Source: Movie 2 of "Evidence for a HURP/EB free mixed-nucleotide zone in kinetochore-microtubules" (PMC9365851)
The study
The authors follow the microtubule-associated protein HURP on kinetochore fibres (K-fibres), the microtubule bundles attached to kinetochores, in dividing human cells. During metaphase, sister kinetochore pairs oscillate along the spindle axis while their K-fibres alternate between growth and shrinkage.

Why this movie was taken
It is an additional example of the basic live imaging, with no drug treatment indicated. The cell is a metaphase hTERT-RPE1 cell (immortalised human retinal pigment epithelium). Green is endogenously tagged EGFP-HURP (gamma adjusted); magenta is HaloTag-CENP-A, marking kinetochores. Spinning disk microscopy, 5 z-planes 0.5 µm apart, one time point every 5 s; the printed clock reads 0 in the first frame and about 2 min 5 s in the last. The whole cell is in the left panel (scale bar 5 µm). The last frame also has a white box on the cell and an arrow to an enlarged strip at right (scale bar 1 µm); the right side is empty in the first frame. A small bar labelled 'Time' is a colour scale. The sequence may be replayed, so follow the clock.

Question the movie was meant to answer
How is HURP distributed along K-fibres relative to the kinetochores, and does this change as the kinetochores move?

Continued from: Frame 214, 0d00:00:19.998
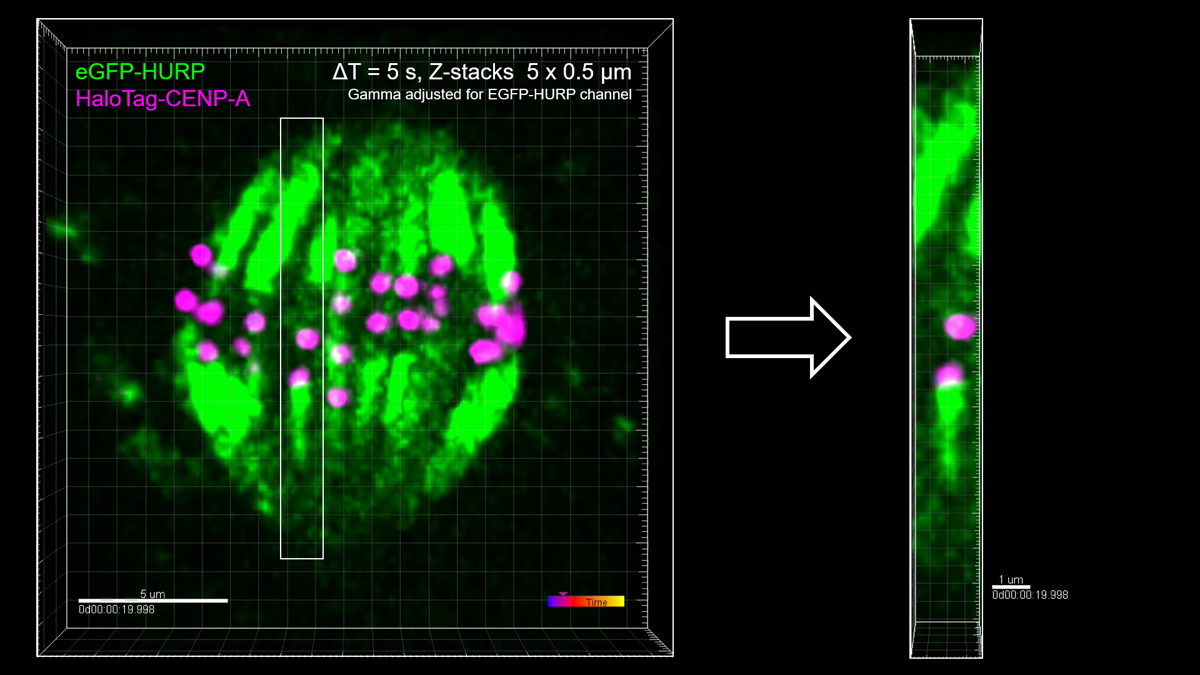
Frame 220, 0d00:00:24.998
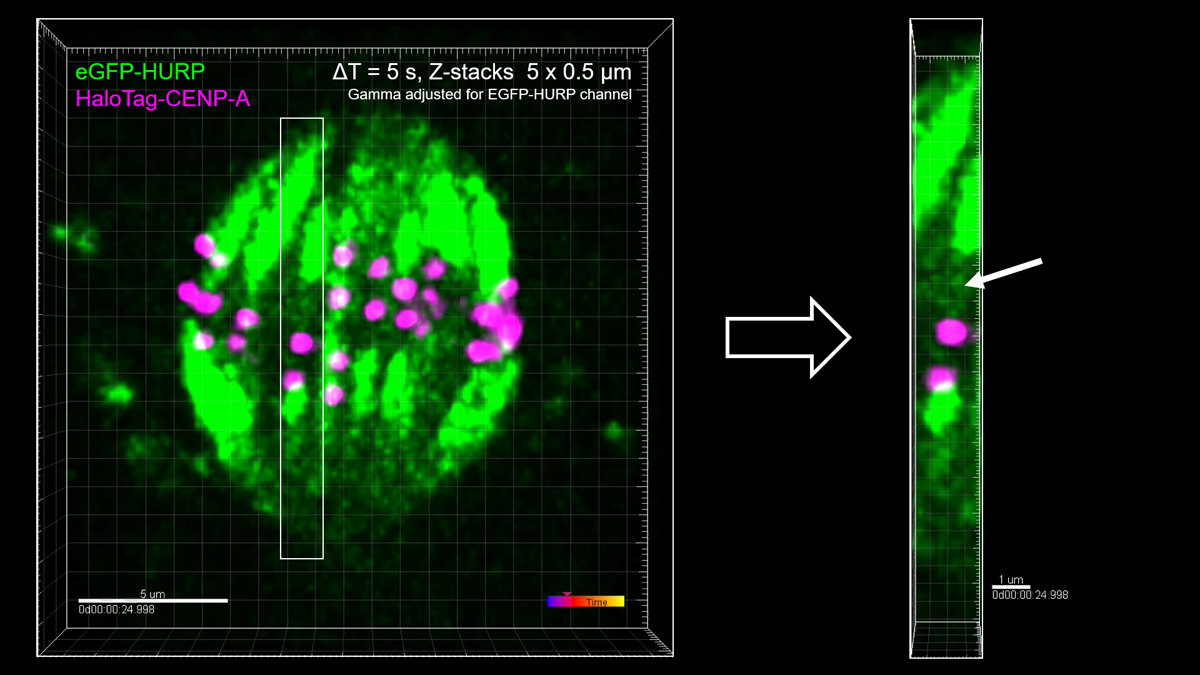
The isolated pair's leading sister has slowed, so shrinkage of its K-fibre has probably slowed after reaching HURP-coated lattice. It advances by less than 0.2 µm in 5 s, compared with 0.25-0.4 µm per time point before, while the trailing sister keeps moving at about its earlier pace and closes in. Their separation eases from about 1.35 to 1.3 µm, which may mark the start of centromere relaxation before the reversal seen in the first playthrough.

The leading kinetochore still overlaps HURP, but that stripe now looks about half as long, having faded at its poleward end. Depolymerisation at the kinetochore cannot explain loss there; fibre tilt out of the volume or HURP release could.

The authors' arrow marks the HURP-poor, probably newly added lattice behind the trailing sister, still about 1.7 µm long with only faint speckle. The sister axis points to the shorter upper stripe, so that stripe is probably on this pair's own K-fibre, and the longer slanting one beside it on a neighbour's.

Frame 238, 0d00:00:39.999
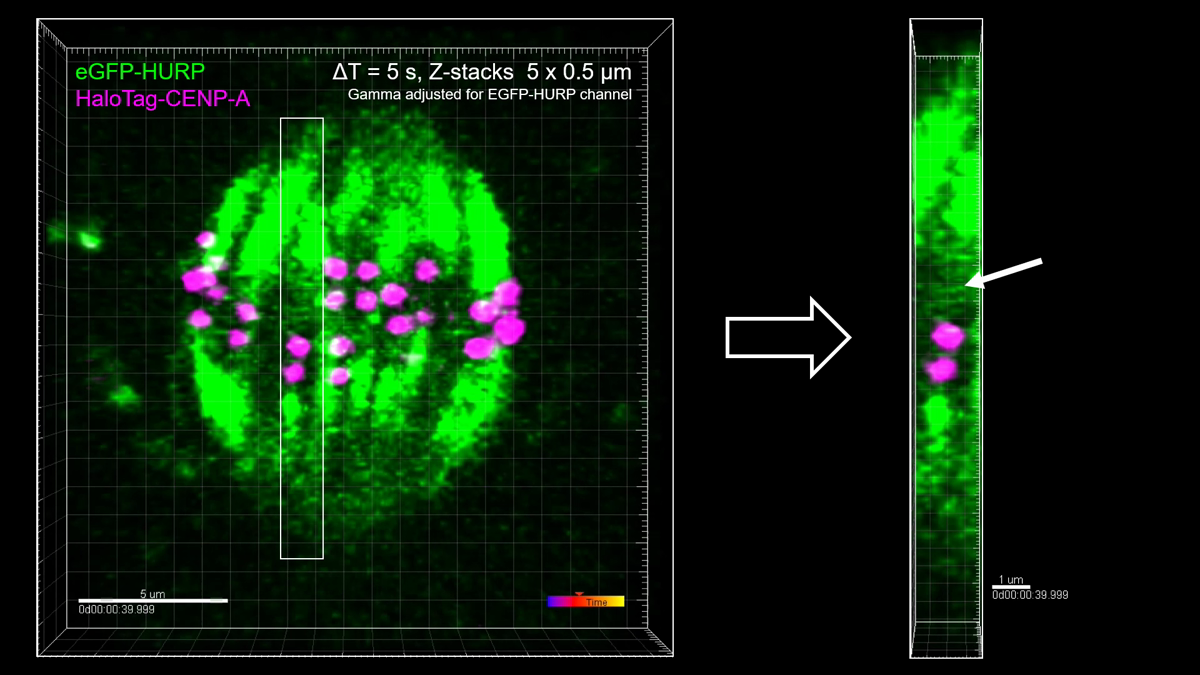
The isolated pair now reverses, and its leading sister turns first, which suggests that the lower K-fibre has switched from shrinkage to growth before the upper one has clearly begun to shrink. Both sisters first drift about 0.2 µm farther toward the lower pole by 30 s. The leading kinetochore then backs off about 0.3 µm in 5 s and only slightly more by 40 s, while its sister scarcely moves. Their separation falls from about 1.25 to 0.9 µm, so recoil of the stretched centromere probably helps pull the leading sister back.

The lower HURP stripe does not follow, and a gap of roughly 0.3 µm opens where they had overlapped, presumably new lattice without HURP. The upper HURP-poor stretch at the arrow remains over 1.5 µm long, so this lattice has stayed largely unoccupied for at least 15 s. HURP is noisier at 40 s, so faint filling cannot be excluded. This replays the earlier reversal and adds detail, not another event.

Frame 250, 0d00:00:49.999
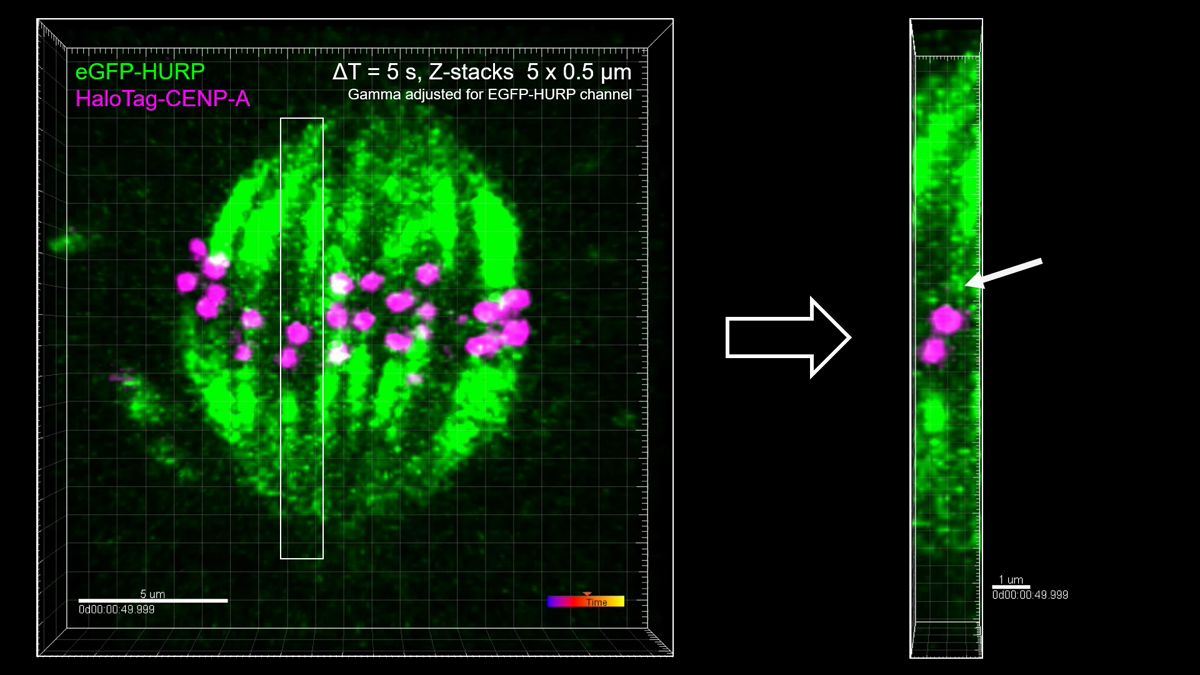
The isolated pair is now clearly in its return stroke, with the upper K-fibre probably shrinking while the lower one grows. Both sisters move about 0.45 µm toward the upper pole, slightly faster after 45 s, and remain roughly 0.85-0.9 µm apart. Recoil of the stretched centromere may have helped start the reversal, but it cannot explain both sisters moving together at nearly constant spacing.

The lower HURP stripe stays behind, so the gap beside the trailing kinetochore widens from about 0.3 to 0.7 µm, consistent with new lattice lacking HURP. Ahead, the leading kinetochore enters the HURP-poor stretch marked by the arrow, probably removing lattice added in the previous stroke before it reaches the older HURP stripe. HURP speckle there is stronger at 50 s, but speckle rises across the spindle too, so recruitment is uncertain.

Just right of the boxed fibre, kinetochores from upper and lower probable pairs converge, which argues against whole-spindle drift.

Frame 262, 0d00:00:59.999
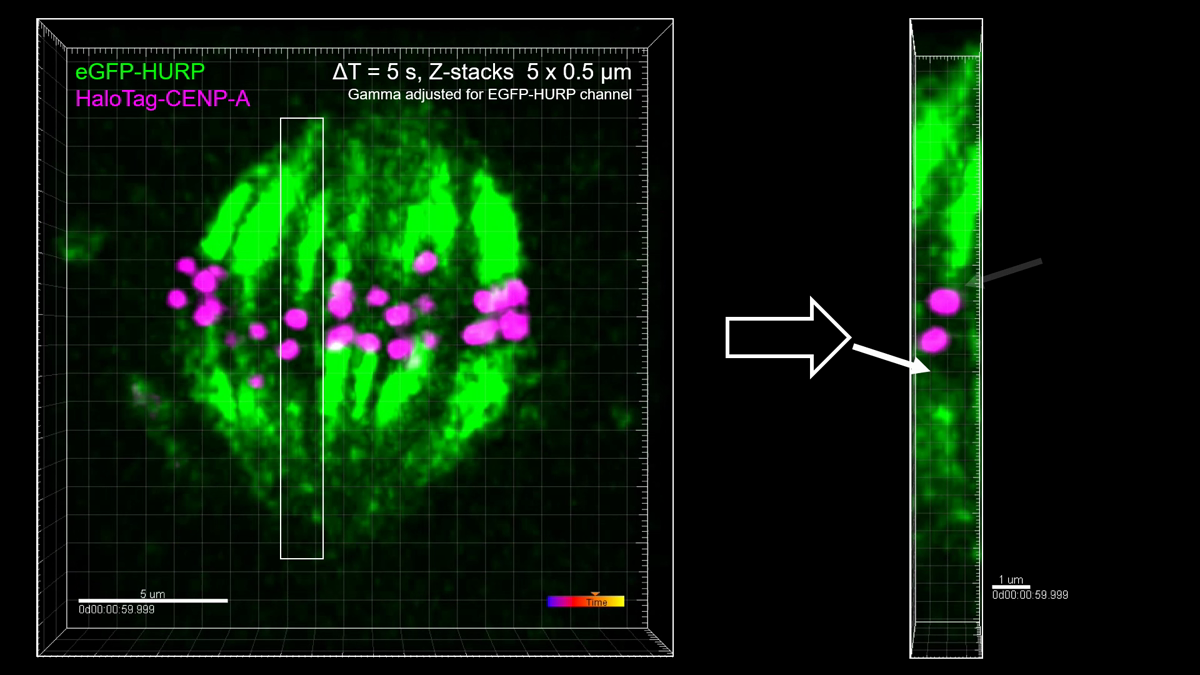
The isolated pair continues its return stroke, and its centromere stretches again because the leading sister moves faster than the trailing one. The upper sister advances about 0.5 µm toward its pole in 10 s and the lower about 0.25 µm, widening the pair from about 0.9 to 1.1 µm. Shortening of the upper K-fibre therefore probably drives this phase, with growth below lagging behind.

The authors' new arrow marks the HURP-poor lattice behind the lower sister, where the gap reaches roughly 1.4 µm. The lower stripe also fades sharply between 55 and 60 s, through HURP loss or fibre tilt, so its end is less certain. Ahead, only about 0.5 µm separates the kinetochore from the upper stripe, less than its travel alone predicts: the stripe now reaches roughly 0.5-0.7 µm farther toward the equator than at 30 s. HURP has probably re-occupied part of the shrinking fibre ahead of the kinetochore, although noisy signal at 40-55 s hides when, and fibre tilt could contribute.

A probable pair to the left moves toward the lower pole, again with the leading sister faster, so neighbouring chromosomes oscillate independently.

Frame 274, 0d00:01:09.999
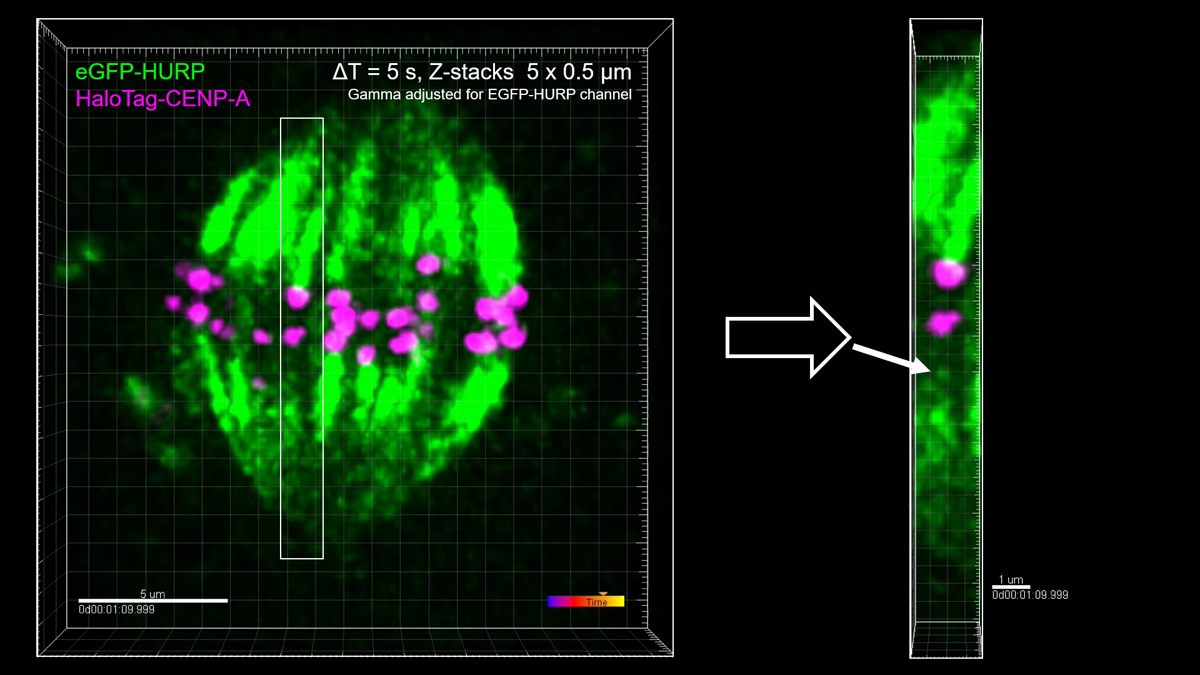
The upper K-fibre's shrinkage brings the isolated pair's leading kinetochore back to HURP-coated lattice, then probably slows sharply. The upper sister advances about 0.6 µm by 65 s, closing the gap to a stripe whose tip barely shifts, then only about 0.15 µm more by 70 s while overlapping it. That fits removal of HURP-poor lattice first, with HURP possibly making the older lattice harder to shorten. On the previous stroke, though, the leading sister continued well past contact.

Tension offers another explanation. The trailing sister follows by only about 0.4 µm, nearly all before 65 s, and the pair widens from about 1.05 to 1.3 µm, so the stretched centromere may be resisting further travel. The arrowed lattice behind it stays HURP-poor, but the lower stripe is too diffuse for that gap to be measured reliably.

A neighbouring kinetochore in the central cluster touches an upper stripe at 65 s, then retreats about 0.5 µm without the tip following, showing again that HURP does not travel with kinetochores.

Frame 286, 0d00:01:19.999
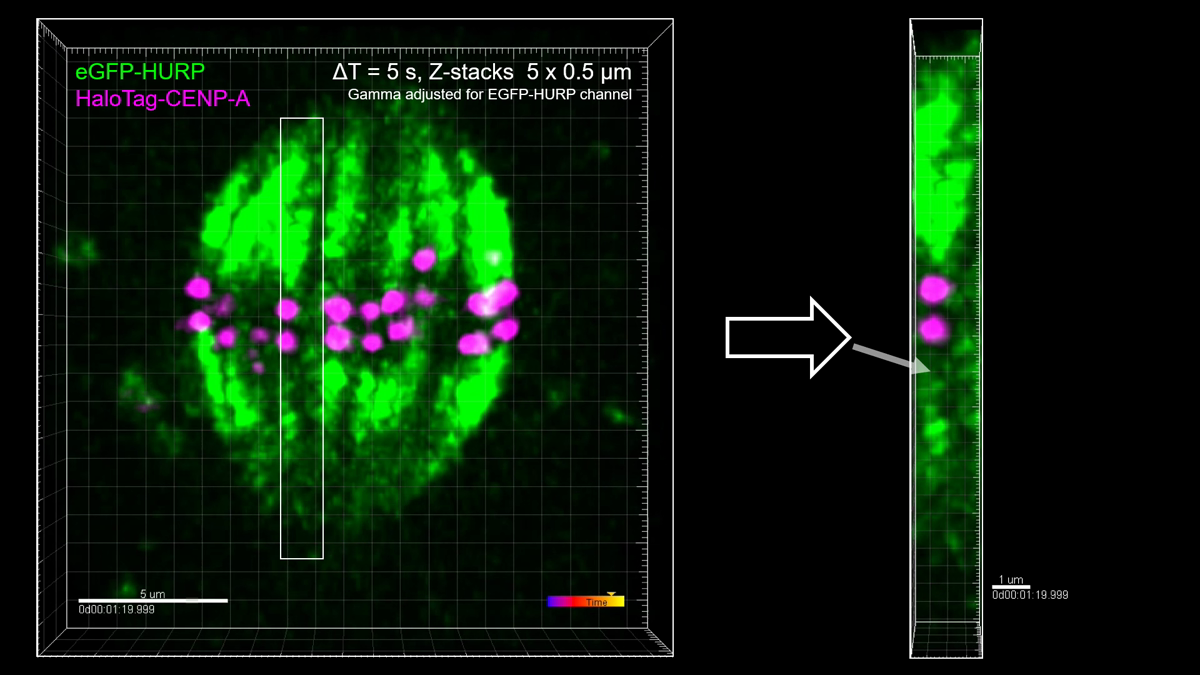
The isolated pair reverses again, and its leading sister turns first, as at 30-40 s, so the upper K-fibre has probably switched from shrinking to growing. The upper sister backs off about 0.4 µm over 10 s. The lower sister hardly moves until 75 s, then shifts about 0.15 µm toward its own pole. Their separation falls from about 1.3 to 1.05 µm, so centromere recoil probably contributes to the first part. The lower K-fibre may only now be starting to shrink.

The upper HURP stripe does not follow: the kinetochore still touches its tip at 75 s, but a gap of about 0.4-0.5 µm separates them by 80 s, presumably new lattice without HURP. This turn comes within about 10 s of contact, against some 20 s on the lower side, so HURP contact alone does not set its timing.

In the central cluster, a lower kinetochore moves the opposite way, leaving its HURP stripe behind, which argues against spindle drift.

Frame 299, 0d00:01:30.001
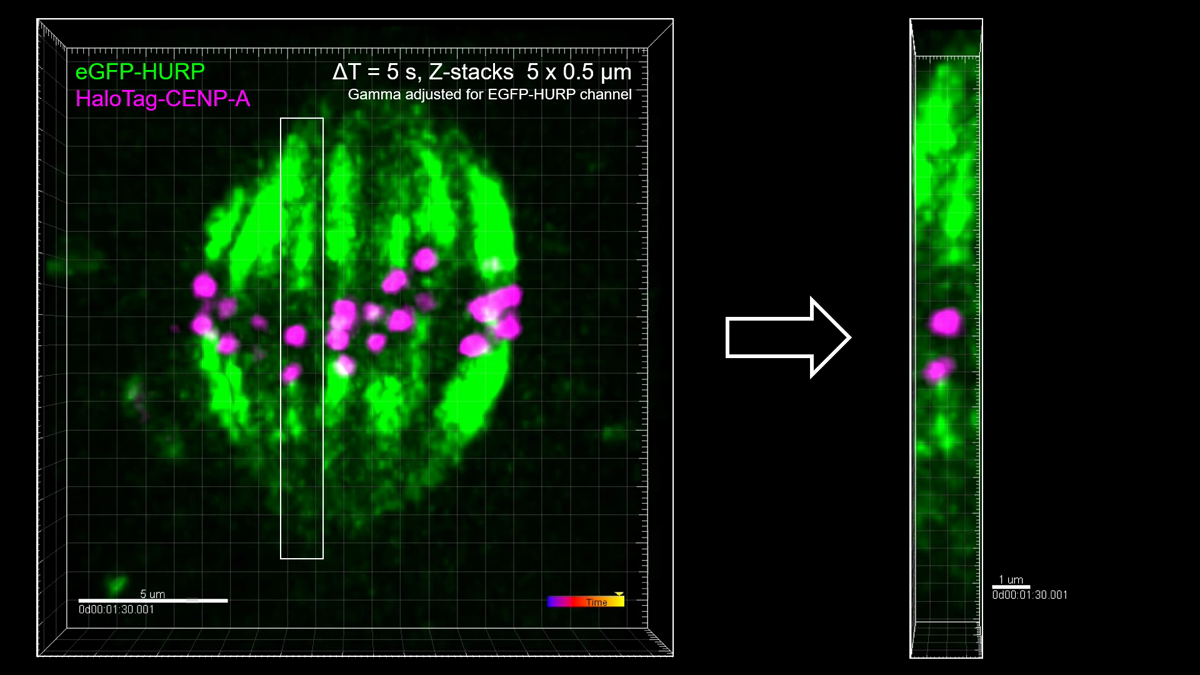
The isolated pair is now fully committed to its next stroke toward the lower pole, so the lower K-fibre, only perhaps starting to shrink at 80 s, is now probably driving the motion. The leading sister moves about 1.1 µm in 10 s and the trailing one about 0.9 µm, stretching the pair from about 1.1 to 1.3 µm, mostly in the first 5 s. Centromere recoil may have begun this turn but cannot sustain a stroke in which the sisters spread apart.

The upper HURP stripe stays nearly in place, so the gap behind the trailing sister widens from about 0.5 to at least 1.2 µm, again consistent with new lattice lacking HURP. Ahead, the gap closes from both ends: the leading kinetochore crosses most of the formerly arrowed stretch, while patchy HURP now reaches about 0.6 µm closer to it than at 80 s. Existing lattice on the shrinking fibre is thus probably regaining HURP as the kinetochore approaches, though tilt into the volume could look similar.

In the central cluster, a kinetochore also moves down into HURP, while just right of centre another rises about 0.7 µm to an upper stripe, so the spindle is not simply drifting.

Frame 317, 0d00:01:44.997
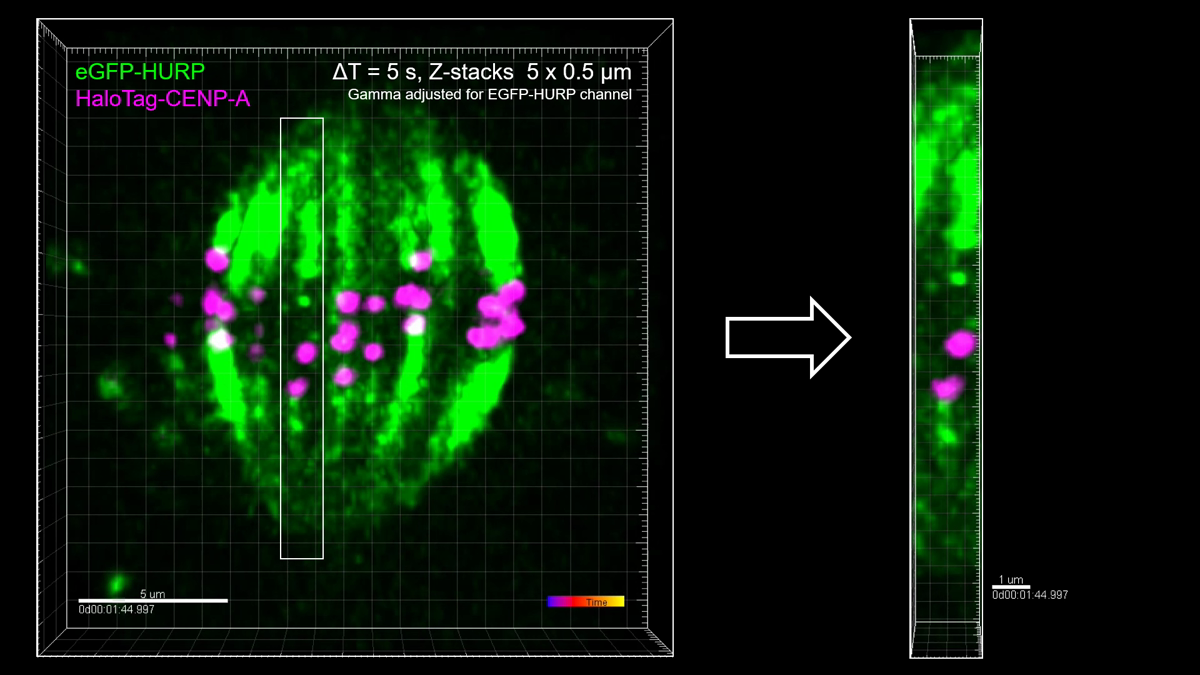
The isolated pair's stroke toward the lower pole is running down as its leading kinetochore enters HURP-coated lattice, so shrinkage of the lower K-fibre has probably slowed. After covering about 1.1 µm in the previous 10 s, the leading sister advances only about 0.5 µm in 15 s, while its partner follows by roughly 0.55 µm, mostly in the first 5 s. They remain 1.2-1.3 µm apart, so tension from the stretched centromere could also be the brake; no reversal is visible yet.

Behind the trailing sister, the HURP-poor stretch reaches over 2 µm. It widens more than that sister travels, because the main upper stripe's end has also slipped roughly 0.3 µm poleward, about what K-fibre flux in this cell line would carry it (PMC9364240), although HURP loss or tilt could add to it. A lone HURP spot inside the gap may be early recruitment or a remnant.

At the spindle's left edge, a kinetochore climbs about 0.9 µm to meet its upper stripe. Right of centre, another stays parked at a stripe tip throughout, showing that contact can accompany a prolonged stall without prompt reversal.

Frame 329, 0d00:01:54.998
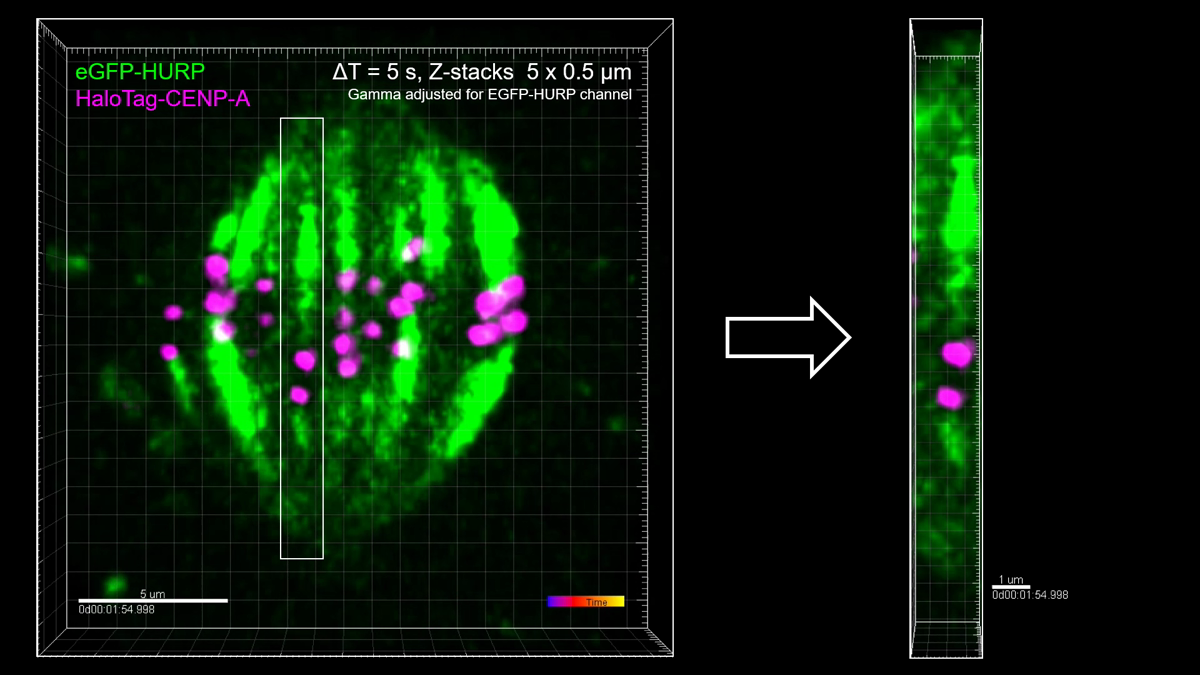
The isolated pair's stroke toward the lower pole appears to end in the same order as before: the centromere stretches, then its leading sister stops or begins turning back first. By 110 s the leading kinetochore advances about 0.35 µm and meets the lower stripe, spreading the pair from about 1.2 to 1.45 µm. By 115 s it has backed off only about 0.1 µm, barely measurable, while its partner keeps moving toward the lower pole, returning the spacing to about 1.2 µm. The lower K-fibre has probably stopped shrinking or begun to regrow, with tension and HURP contact both possible contributors.

Behind the trailing sister, HURP persists and broadens where the lone spot lay, well away from the kinetochore. This fits gradual filling of lattice beyond the stripe tip, though recovery of the faded tip or fibre tilt could look similar.

Right of centre, a lower kinetochore moves about 0.8 µm alongside HURP without stopping, but HURP also lies behind it, so an overlapping fibre may carry that signal.

